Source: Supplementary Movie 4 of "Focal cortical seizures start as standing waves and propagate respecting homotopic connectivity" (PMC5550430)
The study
The authors induce focal seizures in primary visual cortex (V1) of awake, head-fixed mice with a pipette of picrotoxin, a GABA-A receptor blocker. They image the left hemisphere through a thinned-skull window and compare seizure activity with the map of visual areas.

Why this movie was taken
It examines the 6-11 Hz oscillations within one seizure. Excitatory cortical neurons express a calcium sensor (GCaMP3 or GCaMP6f; not stated which here). The movie is a computed average over many cycles, not raw footage. Left: GCaMP signal filtered at 6-11 Hz, normalized to its maximum, with the retinotopic map superimposed; the white dotted lines appear to be visual area contours. Right: phase of the oscillation from the Hilbert transform; colour gives phase, and colour strength gives amplitude at each pixel (in these frames, low amplitude looks dark). Seizure imaging was at 70 frames per second; the time step of this movie is not stated. There is no clock, scale bar or colour bar.

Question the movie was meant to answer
Within one average oscillation cycle, how are the signal and its phase distributed across the cortex, and how do they relate to the visual area map?

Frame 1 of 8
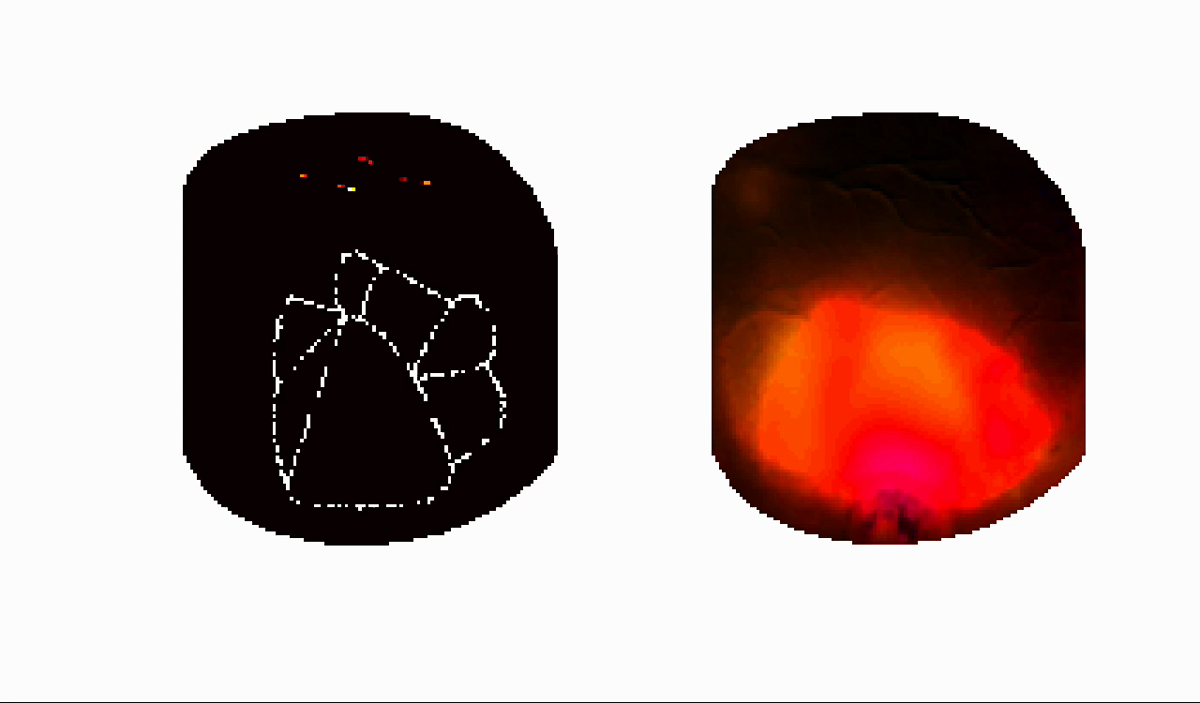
The system is the visual cortex of an awake mouse: V1, the large wedge in the contour map, and the smaller higher visual areas around it. Normally, excitatory neurons in V1 project to matching retinotopic positions in those areas, while GABAergic interneurons limit how strongly and how far activity spreads. Picrotoxin blocks GABA-A receptors locally in V1, so recurrent excitation there can escalate into a seizure. GCaMP reports the summed calcium in excitatory populations, a slowed proxy for firing. The movie asks whether the 6-11 Hz rhythm is synchronous or travels, and whether it follows the map.

In this frame the visual cortex is at a low point of the averaged cycle, with no filtered signal above the display floor in any outlined area. The few isolated anterior pixels are probably noise inflated by normalization. The rhythm nevertheless has high amplitude across V1 and much of its flanking areas, and falls off steeply in anterior cortex. These populations share broadly similar phases but are not perfectly synchronous: a patch in posterior V1 is offset from its surroundings, and gentler differences separate central V1 from both flanks. The posterior patch may lie near the picrotoxin site, but one frame cannot show whether it leads or lags.

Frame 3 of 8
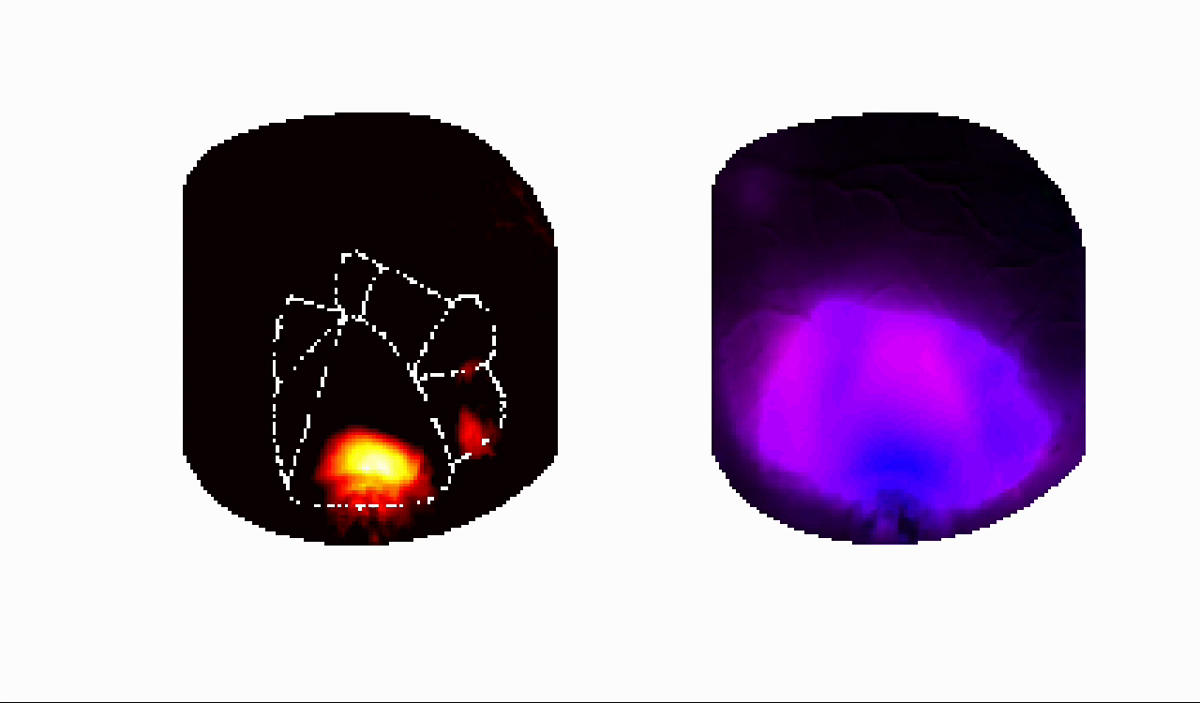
Posterior V1 is the first population to rise above its cycle mean, which is the display floor; one step earlier no outlined area had done so. Its excitatory neurons form one GCaMP focus, with a weaker patch in the adjacent higher area, LM, and a faint one at LM's anterior border. The focus is still about 70° before its own peak, so its brightness comes from scaling to this frame's maximum and marks the start of a burst, not its height.

The phase map resolves the earlier question: as the whole cortex advances by about an eighth of a cycle per frame, posterior V1 is furthest ahead, so it leads. The LM patches trail it by about 15°, the V1 border opposite LM by about 26°, and anterior V1 and the outer flank beyond that border by about 40°.

The tissue between the two foci trails both of them, by up to 24°, so LM was not simply reached by activity creeping through it. V1 axons exciting LM neurons that view a similar part of space would explain this; a shared drive such as thalamus could give a similar picture. The early anterior pixels have vanished, consistent with noise.

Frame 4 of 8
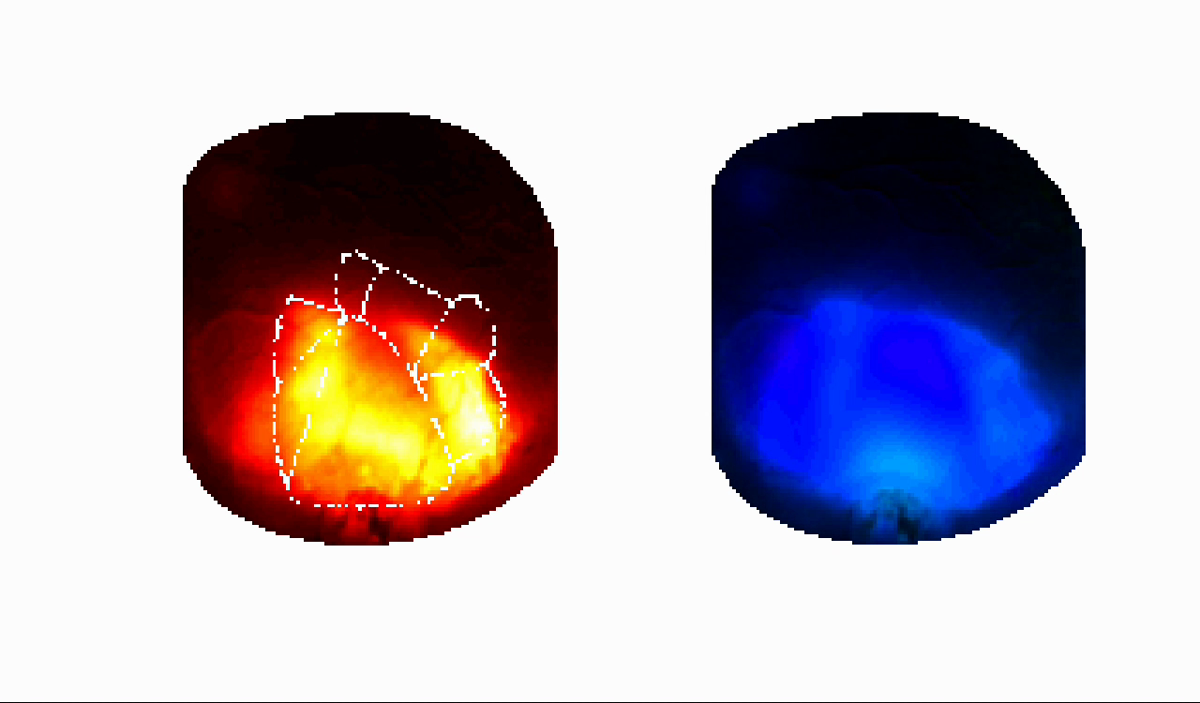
Most of the visual cortex has now joined the active part of the cycle, and its populations are all still rising. Posterior V1 looks dimmer than the crest in front of it only because each frame is scaled to its own maximum and this region oscillates more weakly: its phase is still about 20° short of its peak, and with the scaling undone its signal has roughly doubled since the last frame. The brightest part of V1 now lies anterior to the source because more strongly oscillating neurons there have been recruited. Anterior V1, about 65° before its peak, is still climbing.

LM, about 40° before its peak, is already as bright as V1's crest or brighter, and activity reaches into the area anterior to it. A second band has formed along V1's opposite border, entering the flanking areas (probably PM and AM). This border strip is ahead of anterior V1, whereas the outer flank is as late as anterior V1.

LM, the strip and anterior V1 lie at similar distances from the leading focus yet trail it by about 15°, 26° and 42°, so spread at one speed through adjacent tissue is a poor fit. Local recurrent excitation probably carries the burst within V1 while long-range axons recruit connected neurons elsewhere, although shared thalamic drive remains possible.

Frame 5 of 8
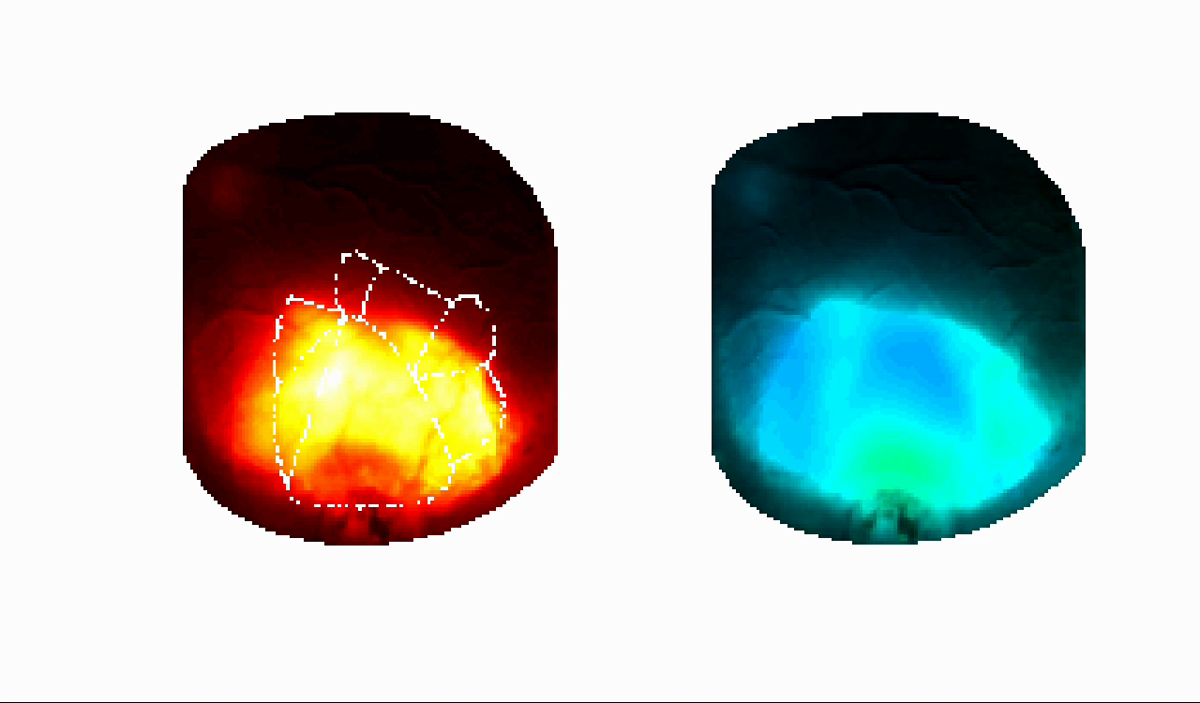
Most of V1 and its flanking areas are now near the peak of the cycle together: LM and the probable PM border strip are within about 10° of their maxima, while anterior V1 and the outer flank are still rising, some 20° short. Posterior V1, which led, passed its peak between the last frame and this one and is about 20° beyond it.

The dark patch in posterior V1 is therefore not a trough. With the scaling undone its signal is about the same as one frame earlier, above its cycle mean, and the region oscillates only about half as strongly as the border strip. Why the leader swings least is not shown; perhaps sustained depolarization or high, partly saturating calcium in disinhibited tissue compresses each burst, or the optics are poorer near the window edge.

The earlier gaps between V1 and the flanking areas have filled in. The ordering persists: posterior V1 first, then LM, then the border strip, with anterior V1 and the outer flank last. Lags that survive averaging over many cycles argue for a repeatable route through connected populations.

The far parts of the anterior areas remain near the floor, so participation follows only parts of these areas, perhaps those retinotopically matched to the active V1.

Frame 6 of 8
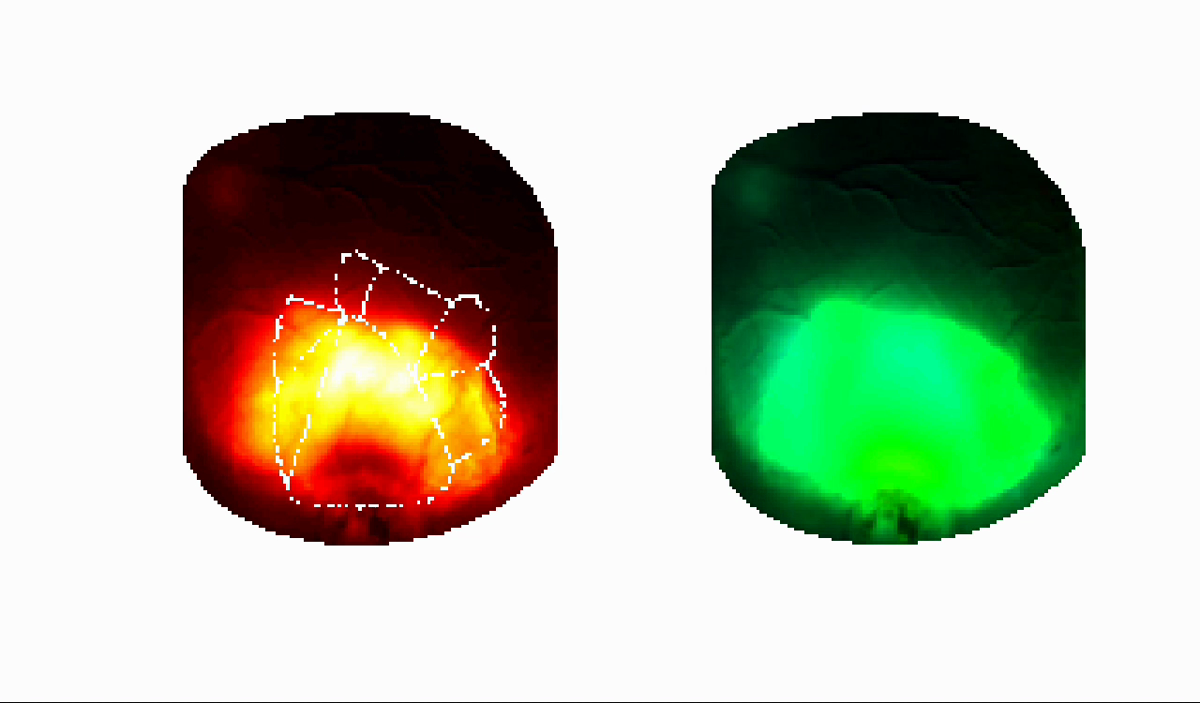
The wave is now leaving the areas that led, and every strongly active visual population is past its peak: posterior V1 by about 70°, LM by about 50°, anterior V1 by only about 25°. Anterior V1 reached its maximum between the last frame and this one and is now the brightest crest, an arc running toward the LM border, because the others have fallen further. Posterior V1 drops to well under half its previous level, though still above its cycle mean. LM and part of the area anterior to it dim next, and the PM border strip also fades, while the outer flank hardly changes. Decline thus broadly repeats the order of recruitment.

The arc-shaped edge of the darkened region, facing away from the origin, fits spread through local horizontal connections within V1. LM's earlier peak still favours a faster long-range route or shared drive. Each population may end its burst through its own recovery processes, or through inhibition spared outside the picrotoxin zone; GCaMP in excitatory cells cannot separate these.

The phase map looks more uniform, but the similar hues hide lags rather than showing synchrony: posterior V1 is still about an eighth of a cycle ahead of anterior V1. The crest has not entered the far anterior areas, so participation remains spatially limited.

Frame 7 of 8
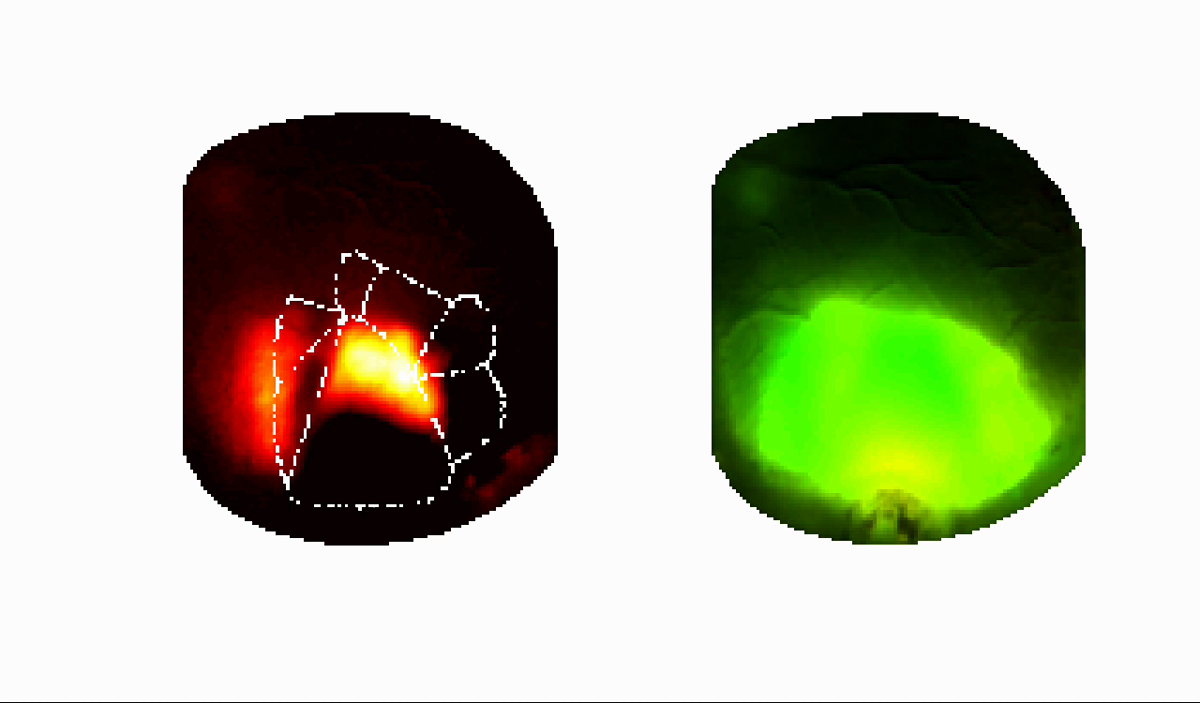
The active half of the averaged cycle is ending, and only the latest populations remain above their cycle mean: anterior V1 with the adjoining edge of the area in front, and the outer flank beyond PM. They are fading too. Anterior V1 is about 70° past its peak, at roughly a third of its maximum, and looks bright only because this frame is scaled up. Its crest has hardly moved; the dark zone has widened anteriorly as each V1 population in turn falls below its mean. LM and AL have dropped almost entirely to the floor. Phase agrees: posterior V1 is furthest ahead, with LM and the V1-PM border strip also ahead of anterior V1.

The border strip, having peaked earlier, now lies dark between the two late foci. Lag therefore does not simply grow with distance from the origin; it rises on both sides of this border. In the retinotopic map shown for the same contours elsewhere in this study, both late foci lie toward the same end of the mapped coordinate, as expected if matched connections shape recruitment, although shared thalamic drive could contribute. Part of the outer focus lies outside the contours; in other mice visual cortex continues medial to PM and AM (PMC5218535). The crest crosses V1's anterior border without a gap, which fits local spread, but scattered light would also soften that boundary.

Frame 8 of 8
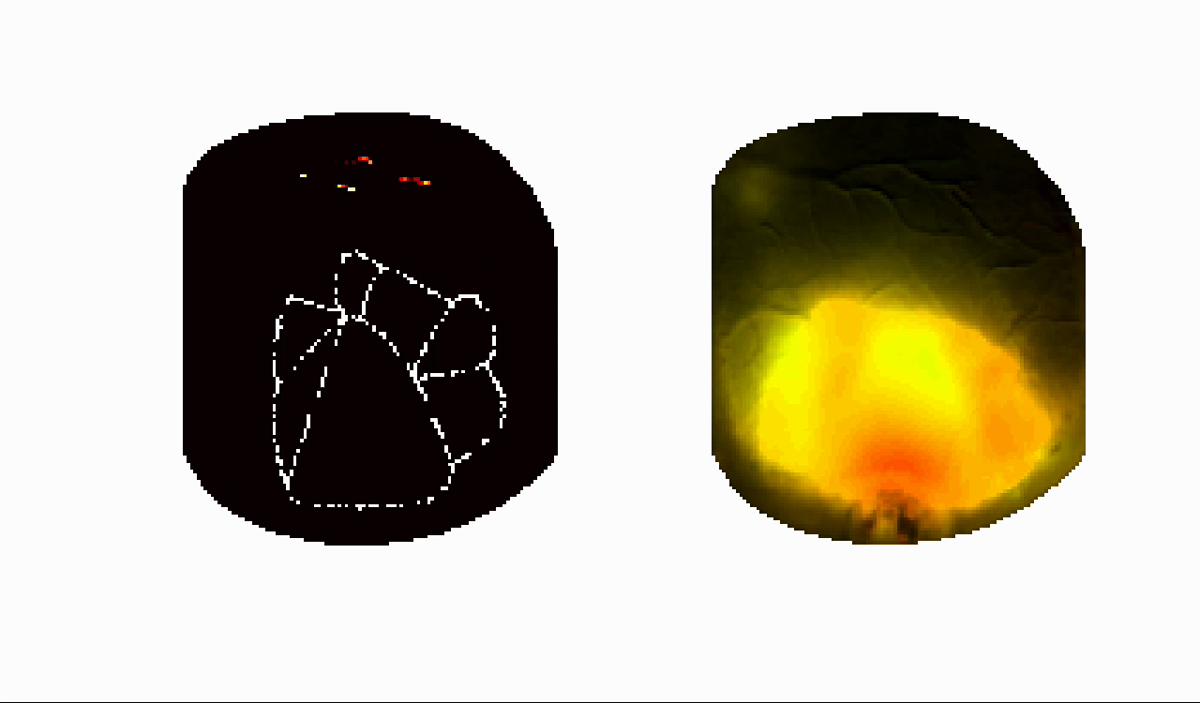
The last active populations, anterior V1 and the outer flank, have now joined the rest of visual cortex below the cycle mean, with no outlined area above the floor. The isolated anterior pixels lie along surface vessels and stand out again, as in frame 1, so they are probably vessel or noise signal amplified by scaling to each frame's own maximum. Brightness therefore cannot be compared directly between frames, and phase is the firmer evidence.

Phase still advances with its order intact as the cortex falls toward the trough: posterior V1 is nearest to it, LM follows, the V1-PM border strip is intermediate, and anterior V1 and the outer flank trail. The whole spread is about 40°, roughly an eighth of a cycle or 11-20 ms at 6-11 Hz, which is why all areas can be low together. So short a lag suits coupled populations relaying each burst through synapses.

Posterior V1 is thus positioned to lead the next cycle, probably because disinhibited neurons near the picrotoxin recover and reignite first. The average cannot show this cause directly, or exclude a thalamic pacemaker.

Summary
Local GABA-A block in V1 lets recurrent excitation produce seizure bursts, and in this averaged cycle each burst reaches visual areas in a repeatable order. There is no clock; each frame advances the phase by about 45°, so the eight frames make one cycle, which at 6-11 Hz lasts about 90-170 ms. In frames 1-2 all outlined areas are below their cycle mean. In frame 3 excitatory neurons in posterior V1 rise first, with a separate weaker focus in LM. In frame 4 all populations are still rising, and LM and a strip along the probable V1-PM border brighten. Posterior V1 peaks between frames 4 and 5, LM and the strip peak near frame 5, and anterior V1 and the outer medial flank peak between frames 5 and 6. In frame 7 only those last two remain above the mean, already fading. By frame 8 all are low again, with the phase order intact. Each frame is scaled to its own maximum, so posterior V1's dim look in frames 4-5 is a weak oscillation near its peak, not a decline. Horizontal connections within V1 and long-range axons probably carry the burst, but the movie does not test either pathway.

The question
The movie answers this partly. The oscillation is neither synchronous nor a single expanding ring. Relative to posterior V1, LM trails by about 15°, the V1-PM border strip by about 26°, and anterior V1 and the outer flank by about 40°, an eighth of a cycle or 11-20 ms. The pattern relates to the visual map: the tissue between the V1 and LM foci trails both (frame 3), and lag rises on both sides of the V1-PM border (frame 7). In the retinotopic map shown for the same contours elsewhere in this study, the two early foci have similar values on average and the two late sites lie toward the other end. This suits spread within V1 plus recruitment of connected, retinotopically matched sites. The match is only partial: one coordinate is available, the V1 focus spans much of its range, and V1 neurons at its extreme are not the earliest. Thalamic drive remains unresolved.

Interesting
First, high oscillation amplitude stops partway through the anterior higher areas (frames 4, 5). Perhaps only neurons matched to the active part of V1 are recruited; optics or weaker expression could contribute. Confidence is moderate. Moving the picrotoxin site across V1 should move this edge predictably.

Second, posterior V1 leads yet oscillates only about half as strongly as the V1-PM border strip (frames 4-6). The weak rhythm is also visible in the unaveraged seizure movie with the same contours. Sustained depolarization, saturating calcium signals or poorer optics near the window edge could explain it. The difference is clear; the mechanism is a guess. Voltage imaging or patch recordings at the focus could separate these.

Third, a faint patch posterolateral to LM, outside the contours, is still above its mean in frame 7 while LM is at the floor. Its lag, about 30°, exceeds LM's but is no longer than that of the V1-LM border, so it is not unusually late. It may be a downstream area such as POR, or low-amplitude scattered signal. Confidence is low. Wider retinotopic mapping, electrodes there, and silencing LM would test whether it is real and relayed through LM.

